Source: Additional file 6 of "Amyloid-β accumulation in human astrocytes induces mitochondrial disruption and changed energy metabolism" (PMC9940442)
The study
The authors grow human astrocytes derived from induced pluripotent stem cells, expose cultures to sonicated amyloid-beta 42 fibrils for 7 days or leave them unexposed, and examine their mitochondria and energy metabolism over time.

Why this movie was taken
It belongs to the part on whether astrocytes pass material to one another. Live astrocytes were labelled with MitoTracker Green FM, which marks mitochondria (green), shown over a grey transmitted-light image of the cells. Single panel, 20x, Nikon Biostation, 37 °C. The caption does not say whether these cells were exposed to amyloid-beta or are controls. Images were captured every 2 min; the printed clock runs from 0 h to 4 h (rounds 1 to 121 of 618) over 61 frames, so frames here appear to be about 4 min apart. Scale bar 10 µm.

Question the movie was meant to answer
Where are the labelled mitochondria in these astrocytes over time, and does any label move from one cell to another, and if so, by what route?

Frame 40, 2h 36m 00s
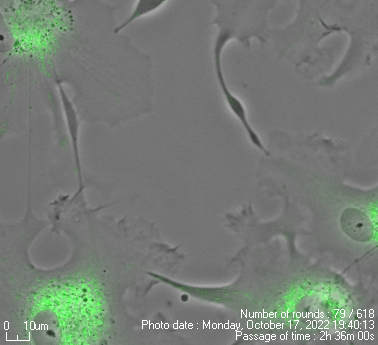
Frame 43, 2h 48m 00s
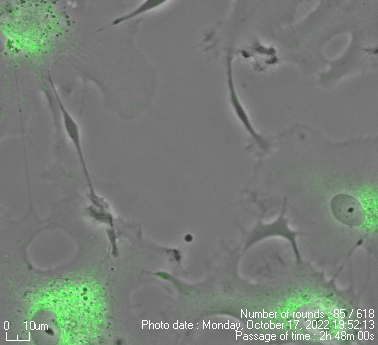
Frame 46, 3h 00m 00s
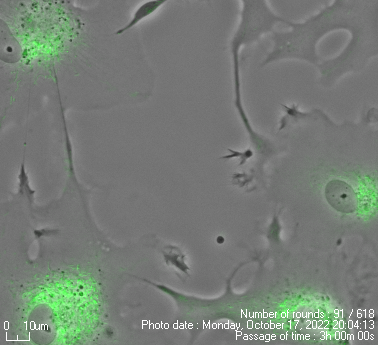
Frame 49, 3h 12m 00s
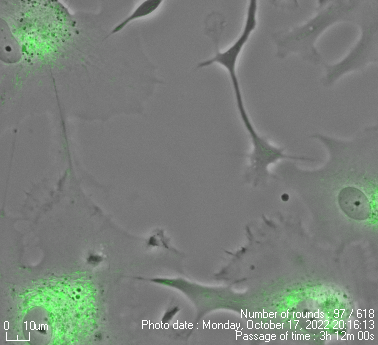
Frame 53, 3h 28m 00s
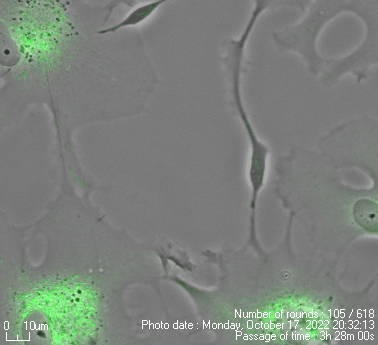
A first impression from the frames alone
A second, smaller labelled bead follows the same strand to the same cell at nearly constant speed. Seen: a small labelled bead that had waited near the upper-left cell slides down the strand, covers about 10-12 µm per 4 min from 3h, and reaches the lower-left cell's margin by 3h12m. It starts nearer the upper cell than the first packet did, so it is a cleaner candidate for donor-derived cargo. Inference: the route can be used again. A second labelled fragment at the base means the final label may not all be delivered.

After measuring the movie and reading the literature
Bead rides a retracting strand toward its neighbour
In one event in one movie, a mitochondria-dye-labelled bead that seems to slide down a thin bridge between two human astrocytes moves, over its last three tracked frames, in step with the bridge's own upper end, as if the whole bridge were being drawn toward the lower cell.

This rests on one bead on one strand in one movie, with the key comparison in three frames. Who owned the strand, whether the bead is a mitochondrion, and whether it entered the lower cell could not be tested.

Two astrocytes at the left are joined by a thin outer strand. The first reader saw a small MitoTracker-labelled bead slide down it and concluded that the route can be used again. The bead is real. It appears as a thickening near the upper cell around frame 35, waits through frames 37-42, and reaches the base by frame 49. It carries its own green signal. Its steps grow from 1.5 to about 11 µm per 4 min before levelling at about 10-12.

What the first reading missed is the strand. A second, nearly unlabelled bead appears near the upper cell in frame 47 and also moves down, 10.6 and 9.7 µm in two intervals. Its distance to the labelled bead stays at 36.2, 36.9 and 36.6 µm, within 0.1-0.2 µm under other settings. Green peaks give a looser 36.2-37.8 µm. No line is detected above this second bead in frames 48-50, and by frame 51 the strand is gone. The likely reading is that the strand came loose at the top and was drawn to the lower side, carrying the bead. The same kind of measurement does detect sliding: earlier on this strand the packet and another bead went from 41.9 to 33.5 µm apart.

Several results limit this. The line test would miss a strand as faint as that in frame 46. Two beads on the neighbouring strand also keep their spacing without withdrawal. In frame 50 the bulb jumps 20.8 µm and closes to 18-19 µm from the label at the base. In frames 43-46 a line is still seen above the bead and no second marker can be identified, so transport along the strand remains possible then. A labelled fragment was already at the base beside the image edge, so delivery is not shown.

The paper uses this field as evidence of transfer through tunnelling nanotubes. Its still panels end at about frame 37, before this event, and the passages read mention no loss of the strand. Nanotube snapping is known, and others correct tracks for movement of the tube. Published speeds cannot decide. What is new is small: this one bead's final run should not be counted as repeat traffic along a standing bridge. A membrane marker, differently coloured cells and the 2-min originals would settle the rest.

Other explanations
1. Motor transport of a mitochondrion along a standing nanotube (first reader).
For: the bead descends from near the upper cell (frames 35-37) and starts moving while a line is seen above it (frames 43-45 clear, 46 faint); about 45 nm/s is within published ranges.
Against: joint motion with the bulb, strand gone by frame 51.
About 0.05 for frames 47-49 alone; about 0.45 for 43-46.

2. Two beads transported at the same speed along an intact strand, which is lost only later (frames 50-51).
For: a line as faint as in frame 46 above the bulb cannot be excluded; a line is seen above it in frame 47; two beads on the right strand also keep 25.6-28.4 µm; the bulb runs on at 20.8 µm into frame 50.
Against: no line detected above the bulb in 3 of 3 frames, equal speed in both intervals, strand vanishing from the top down.
About 0.13.

3. The strand was a protrusion of the lower cell, so the bead may always have been the lower cell's.
For: withdrawal to the lower side, no stump seen.
Against: bead first seen near the upper cell.
Open, about 0.4; compatible with the best explanation.

4. Frame drift: whole-field shifts up to 2.5 px per frame against bead steps of 20-28 px. Below 0.02.

5. Green as an artefact of dark objects: the equally dark bulb has green of 1-3 in frames 48-50 (11 in frame 47, near the upper cell), the bead 26-41. Below 0.03.

6. Label not a mitochondrion: untested; MitoTracker can pass between cells without mitochondria (PMC13030966, abstract only). About 0.25.

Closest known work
Nearest opened: PMC13247071 (passages), real-time snapping of keratocyte nanotubes. Same: a thin bridge failing in live cells. Different: label-free, no labelled cargo followed. Left as new here: one labelled bead moving with the strand's end as the bridge is lost, in astrocytes.

PMC13578765 (passages): mitochondria in glioblastoma TNTs, saltatory, highest mean maximum 60 nm/s; tracks both TNT endpoints because the TNT moves. Here the same correction removes the apparent sliding.

PMC5833423 (passages): 17.5 nm/s mean, up to 256 nm/s. PMC11011538 (passages): 28 nm/s. Speed alone cannot separate transport from withdrawal.

PMC5719970 (passages): same group, astrocyte TNT transfer of alpha-synuclein and mitochondria; no withdrawal with cargo in the passages read.

PMC4572865 (passages): mitochondria through TNTs in PC12 cells; my search words for retraction or rupture found no such passage.

PMC9940442 (source, passages): same field, claims transfer, does not report this event.

PMC13030966: abstract only, not opened.

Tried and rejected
Drift and a darkness-linked green artefact: rejected.
Constant spacing alone as proof: rejected, because two beads on the right strand keep 25.6-28.4 µm over frames 13-27 without any withdrawal.
Positive control for relative motion, first packet against the lower bead on this strand: 38.3 µm (frame 14) up to 41.9 (frame 17), then down to 33.5 (frame 22), so sliding is detectable.
Finding the strand's end in frames 43-46: uninformative, too many granules.
Line test above the bulb: negative but weakly sensitive.
Two control patches gave outliers of -28.6 and -16.7 in frames 44-45, where the empty-field windows probably met moving debris.
Fluorescence before and after arrival: not measurable, because a second fragment lies at the image edge. The 2-min originals are not in the file.

